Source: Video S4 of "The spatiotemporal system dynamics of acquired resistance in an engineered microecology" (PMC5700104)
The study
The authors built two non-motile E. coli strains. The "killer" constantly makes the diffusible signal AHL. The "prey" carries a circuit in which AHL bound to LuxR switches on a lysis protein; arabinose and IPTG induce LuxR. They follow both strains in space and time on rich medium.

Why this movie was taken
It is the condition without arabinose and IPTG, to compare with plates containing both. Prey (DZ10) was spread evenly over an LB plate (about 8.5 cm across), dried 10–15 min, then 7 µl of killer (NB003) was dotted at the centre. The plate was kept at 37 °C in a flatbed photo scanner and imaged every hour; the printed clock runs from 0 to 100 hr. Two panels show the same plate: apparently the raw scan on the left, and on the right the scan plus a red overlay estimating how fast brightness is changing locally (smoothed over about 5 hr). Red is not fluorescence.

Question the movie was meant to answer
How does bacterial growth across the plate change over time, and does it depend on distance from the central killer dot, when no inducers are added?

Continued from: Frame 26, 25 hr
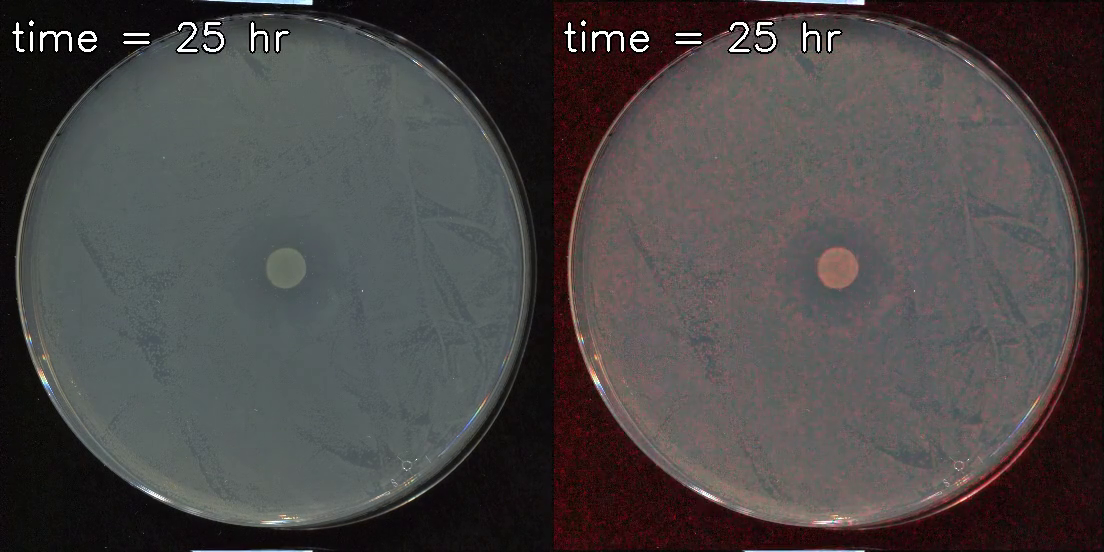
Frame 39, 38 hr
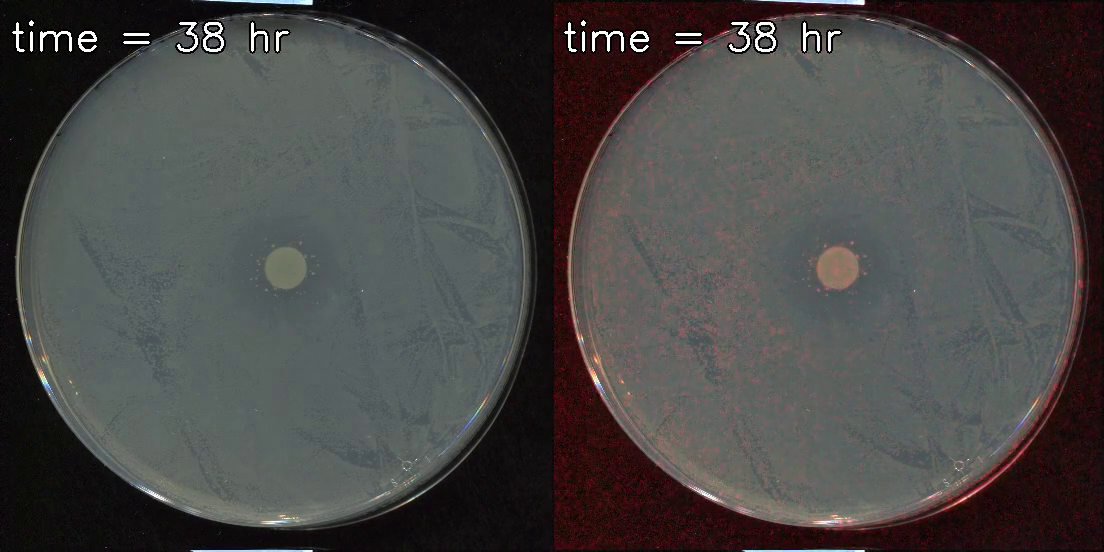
Small, separate colonies are multiplying inside the stalled ring, so some cells there can grow while the surrounding prey cannot. The specks first seen at about 25 hr persist and brighten, more join them from 30 hr, and by 38 hr about twenty stand out in the raw scan, mostly within 3 mm of the killer. They are probably prey mutants with a broken lysis circuit, growing on nutrients left by, or released from, their neighbours. Scattered killer cells are possible, but should have appeared earlier.

Their growth where AHL should be highest shows that usable nutrients remain, so my earlier preference for nutrient arrest over lysis now looks doubtful: leaky killing without inducers fits better, though mutants that scavenge better could also grow.

The thin zone around the killer contrasts more strongly, with its silent area reaching nearly 1 cm from the edge by 36 hr. This is mainly because distant prey keep creeping up in density while bulk prey in the zone stay flat; they show little darkening, so an outward spread of lysis is not established. Killer cells brighten more slowly. Distant prey stay near plateau, their weak signal still fluctuating.

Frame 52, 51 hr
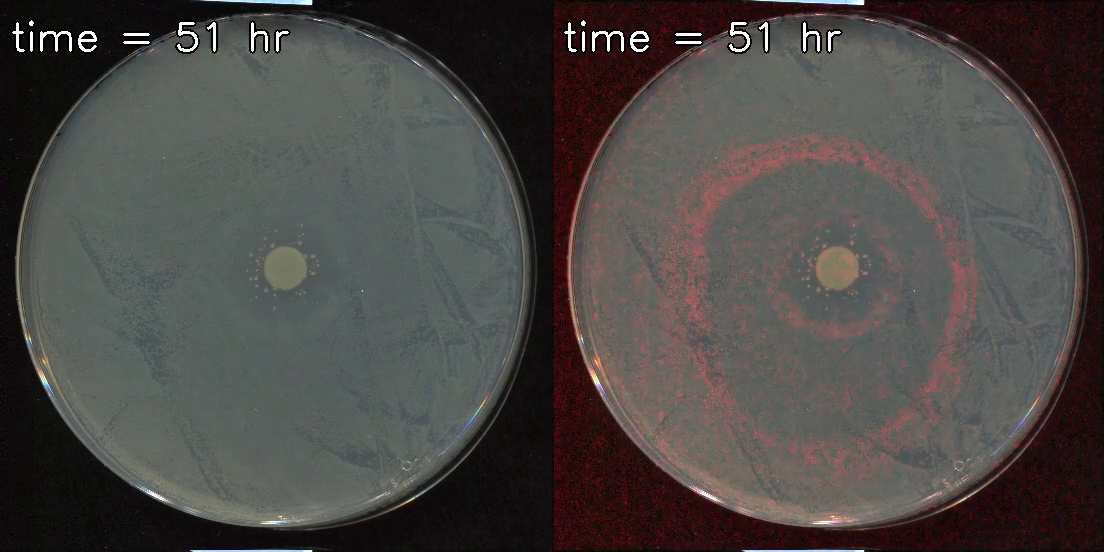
A wave of dimming now travels outward through the prey lawn from around the killer, so the lawn was not finished at its plateau. The rate signal starts at 40 hr as an arc on one side, about 1 cm from the killer's edge, closes into an off-centre ring by about 45 hr, and by 51 hr lies 3 cm from the killer's centre on the leading side and under 2 cm on the opposite side. It advances at 1.6–1.8 mm/hr on the leading side and about 1 mm/hr opposite, steadily on both, whereas simple diffusion from a dot should slow. A relay is therefore possible, in which each patch of changing cells triggers the next. The lopsided start suggests that local lawn state matters as well as AHL.

As the front passes, the raw lawn loses about a seventh of the brightness it had gained and does not regain it within a few hours. Cells are therefore losing scattering mass or changing shape or contents. Leaky lysis fits, but so would starvation, and scattered light cannot tell dead cells from shrunken ones.

About 1 cm from the killer's centre, a fainter second ring appears by 49 hr, roughly 9 hr after the wave left that area. Here the lawn brightens, so it is probably local regrowth by survivors. The presumed mutant colonies enlarge and roughly double in number, reaching about 4 mm from the killer's edge.

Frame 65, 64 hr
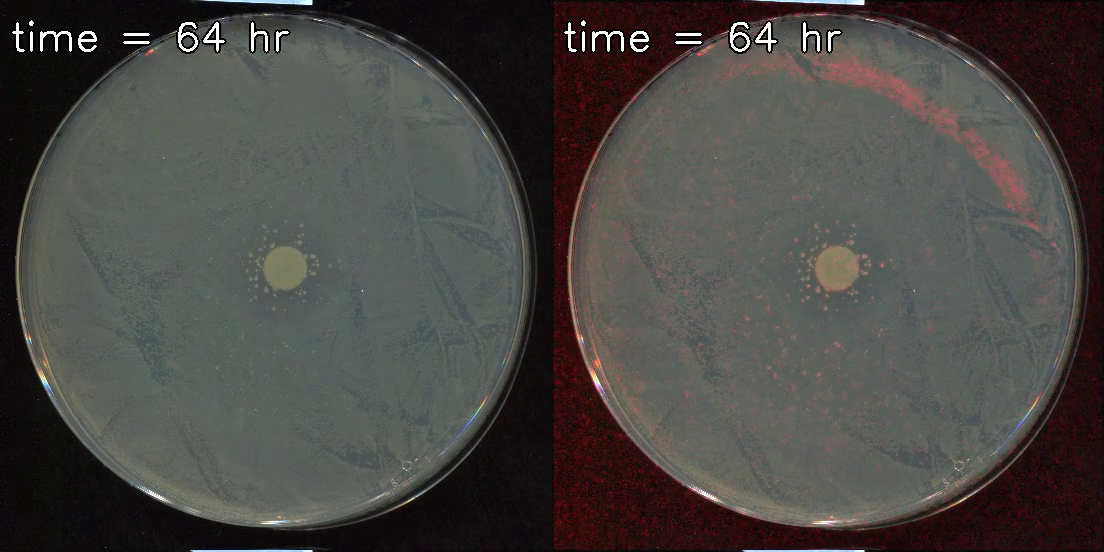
A single wave of dimming sweeps outward through the prey lawn and is nearly finished. It reaches the dish edge first on the side where it began, by about 55–58 hr, leaving only an arc on the opposite side at 64 hr. That arc travels about 1.3 cm in 13 hr at a steady 1 mm/hr, without the slowing expected of diffusion from a dot, which keeps a relay through the lawn plausible. The front breaks and shifts at sparse streaks, again implicating local lawn density.

The lawn behind stays dimmer by about a seventh of its built-up brightness, so the wave is a loss of scattering mass rather than growth. AHL need not drive it: on the study's prey-only plate, a front with the same loss and similar speed starts at about 64 hr with no killer present. Here the killer may bring forward a collapse that aging prey can undergo alone, through nutrient drawdown or leaky lysis, though one plate of each cannot prove the timing effect.

Small spots brighten up to about 2 cm from the killer, mainly on the side swept first and 10–20 hr after the front passed. They are probably survivors feeding on released nutrients. The inner ring, where the lawn brightens, peaks on the far side about 3 hr after the near side and fades by about 57 hr without travelling far, so this regrowth was brief. Presumed mutant colonies grow from about 35 to 50; killer cells stay almost confined.

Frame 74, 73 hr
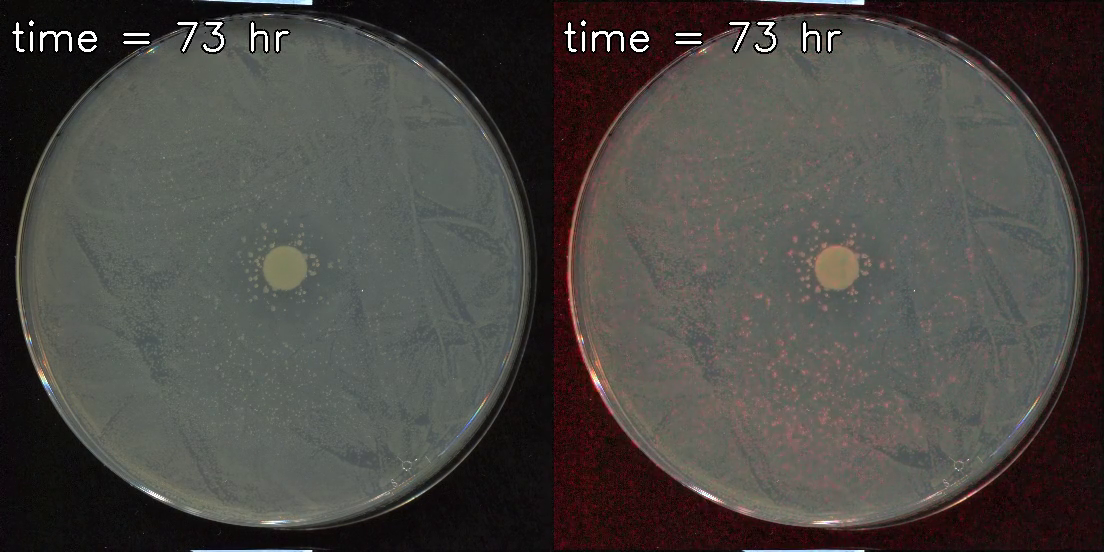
The outward wave has died out at the dish edge, and the swept lawn is now dotted with small growing colonies. The last arc shortens as successive parts meet the rim, survives at 72 hr only as a remnant at the edge, and is gone by 73 hr. It probably ended because it ran out of unswept prey. The bulk lawn it crossed has kept most of its loss of brightness, although the haze is dimmed rather than cleared, so cells may have lysed or simply shrunk.

Behind the wave, fixed spots multiply and brighten, reaching about 3 cm from the killer on the side swept first but staying sparser on the side swept last. This order suggests that the wave prepares the ground, probably by releasing nutrients to resistant prey mutants. The wave alone may not be enough: on the study's prey-only plate, the swept lawn shows no comparable crop of colonies even 30 hr later. That favours selection by the killer's AHL acting through leaky lysis, but it is a single comparison. In aging E. coli cultures, fitter mutants also replace starving kin without any lysis circuit, though over many days [PMC7160681].

The sudden stronger signal at 73 hr also covers the killer disc, silent for most of this interval, so it may be partly a lighting change. However, the spots are visible in the raw scan. Killer cells remain almost confined.

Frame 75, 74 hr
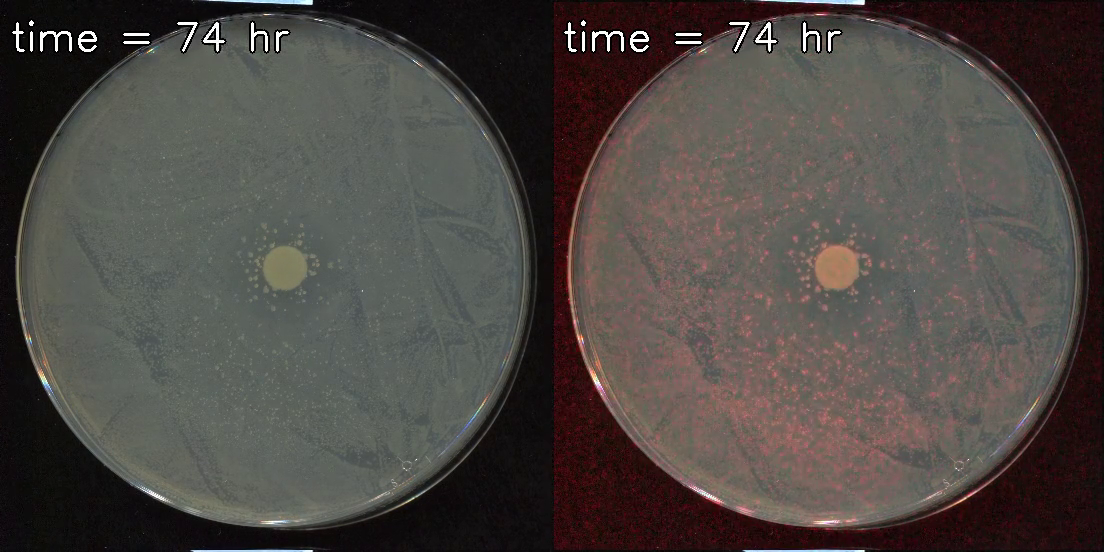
The resistant-looking colonies probably keep growing slowly in place, but this hour shows no clear new step in the lawn. The rate signal strengthens at the existing spots and spreads into the lawn between them, most densely on the side swept first, while the raw scan shows almost no new colonies or enlargement. The killer disc, quiet for many hours, gains signal across its whole width without spreading. Old killer cells and scattered colonies are unlikely to speed up together within an hour, so a small brightness shift in the scanner, carried by the smoothing, probably explains much of the rise.

The thin lawn around the killer stays nearly silent, except for the presumed mutants. This fits bulk prey that are lysed or arrested there while a few variants grow, but sparse cells would also respond less to a lighting change. If the signal fades while the spots keep enlarging, colony growth is the real process.

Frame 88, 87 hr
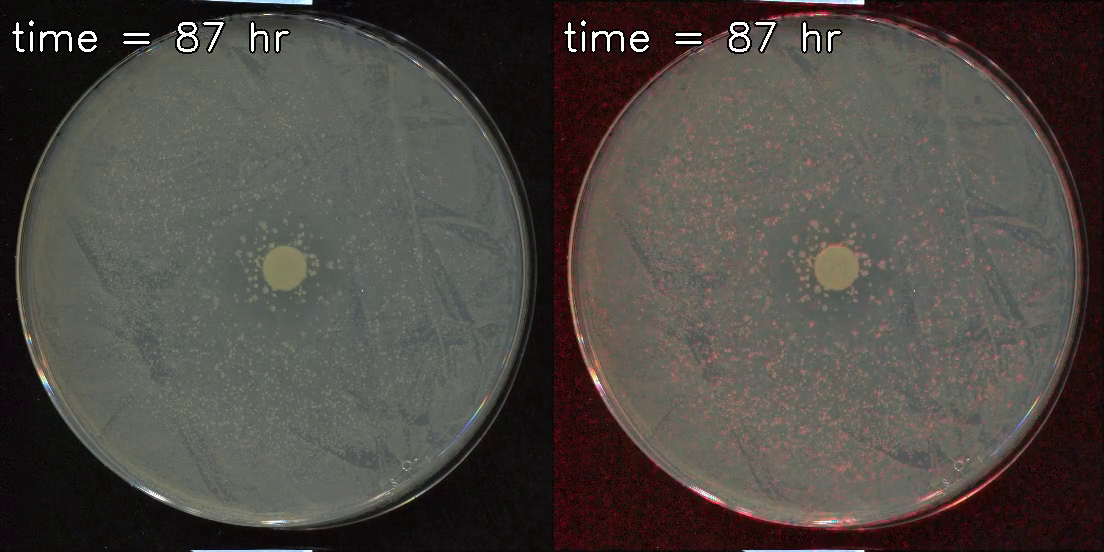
Small colonies are still growing in place within the swept prey lawn, which passes the test I set at 74 hr. The rate signal fades by 78 hr, yet the colonies become larger, crisper and apparently more numerous in the raw scan by 87 hr. When the signal returns, at 80 hr and again at 87 hr, it sits mainly on the colonies, while the lawn between them and most of the killer disc stay quiet. The 74 hr surge was therefore probably partly a scanner shift, but the underlying growth is real.

Colonies remain small and crowded far from the killer, but larger and sparser beside it. The inner ones started earlier and probably have fewer neighbours sharing nutrients; by 87 hr their signal is weak, so they may be slowing. This pattern fits prey variants feeding on dead or lysed kin, although starvation-adapted mutants would look similar. The thin zone does not refill, so bulk prey there have not recovered, and the killer population stays confined.

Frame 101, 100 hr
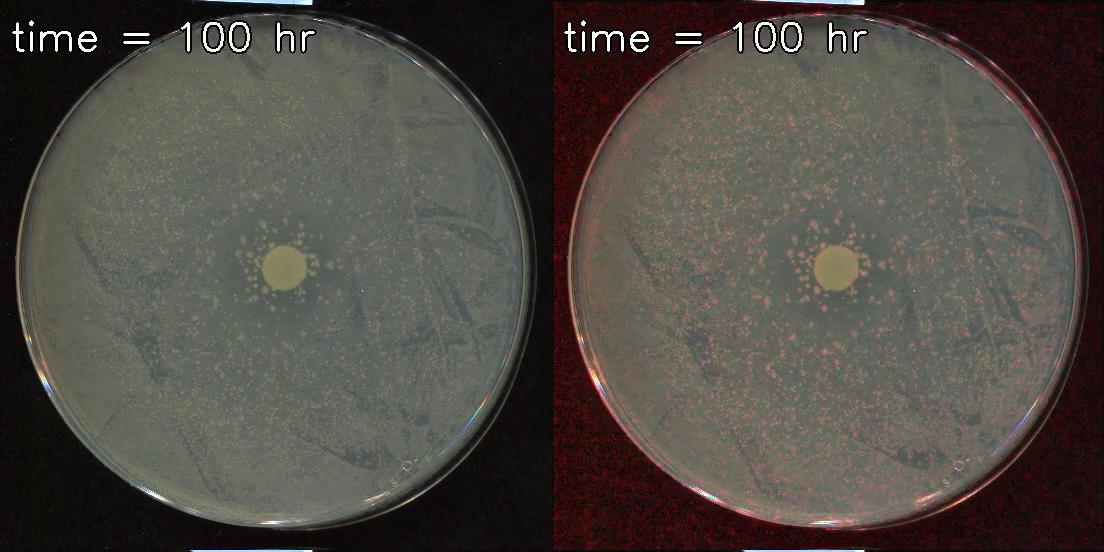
The plate ends in slow maturation: small colonies still thicken in place, while the bulk lawn starts no new growth phase or travelling wave. In the raw scan, colonies are only slightly brighter and crisper at 100 hr than at 87 hr. Their rate signal fades and returns every few hours, often together with the killer disc's. Bright, dense cells respond most to scanner changes, so these swings are not bursts of division. Inner colonies regain signal too, so my 87 hr suggestion that they were slowing is not supported.

The thin zone around the killer remains unfilled except by colonies, and NB003 has spread very little, its disc widening only from about 6.8 to 7.4 mm. Distance from the killer therefore mattered even without inducers, in early slowing, local arrest, and late colony size and spacing. The outward wave is a weaker case, because prey alone also undergo one on a companion plate, though later and from a different place. With both inducers, the study's matching plate forms almost no lawn within 2 cm of the killer, so killing here was greatly reduced. Leaky AHL-triggered lysis with resistant survivors is a plausible explanation for the inner zone and colonies, but nutrient competition and starvation-adapted mutants could contribute; separating them needs viable counts, colony genotypes or a killer lacking AHL.

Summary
Killer cells (NB003) release AHL from the centre of a prey lawn (DZ10). Without arabinose and IPTG, prey should make little LuxR and lysis protein, so growth should mostly follow nutrient supply. The killer became visible at about 6 hr, and the prey's rate signal covered most of the plate by 9 hr, appearing early around the killer. Prey near the killer were slowed by 12 hr, partly recovered by 14 hr, then stalled in a ring about 4 mm wide by 18 hr. Distant prey slowed towards a plateau at 18–25 hr, while a band just outside the ring kept growing longest. Separate colonies arose beside the killer from about 25 hr. From 40 to 72 hr, a wave of dimming swept outward and cost the lawn about a seventh of its built-up brightness; small colonies then multiplied behind it and persisted to 100 hr. The killer disc widened only from about 6.8 to 7.4 mm. A similar wave crosses a companion plate of prey alone, but without the colonies, so the wave need not involve the killer, whereas leaky lysis with resistant survivors remains plausible for the thin zone and colonies. Nutrient competition and starvation-adapted mutants remain alternatives.

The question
Partly answered. Most prey grew widely from about 9 hr and slowed after 16–18 hr, and growth did depend on distance from the killer. At 18 hr, prey beside it had stalled while distant prey were still gaining mass; at 23 hr, a late-growing band surrounded that ring. At 64 hr, the dimming wave was near the dish edge, and by 100 hr colonies were large and sparse near the killer but small and crowded farther out. These effects are modest beside the induced plate, where almost no lawn formed within 2 cm of the killer. The movie cannot show why: scattered light does not distinguish live from dead cells, the rate signal fluctuates and marks both gain and loss, and uneven seeding adds differences.

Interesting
1. Colonies grow where bulk prey stall (about 25 hr onward). They are probably prey with broken lysis circuits, so the stalled zone is not nutrient-exhausted. Moderate confidence; scavenging mutants or stray killer cells are possible. Pick colonies, identify the strain, sequence the circuit and retest with AHL.

2. A dimming wave crosses the lawn at a steady 1–1.8 mm/hr (40–72 hr), starting off-centre. The movement and the loss of brightness are clear, the cause is not. Prey alone show the same loss and similar speed, starting about 24 hr later, so it may be a self-propagating collapse of aging prey that the killer advances. Repeat both plates, use an AHL-null killer and prey lacking the lysis gene, and add a LuxR-responsive reporter and a dead-cell stain.

3. Small colonies appear across the swept lawn, first on the side swept first, 10–20 hr after the wave (about 56–87 hr). The wave may free nutrients for rare variants. The order is fairly clear, causation uncertain. The prey-only plate shows no such crop in the 30 hr after its own wave, which hints that AHL selects lysis-resistant prey. Count viable cells and genotype colonies ahead of and behind the wave, with and without the killer.

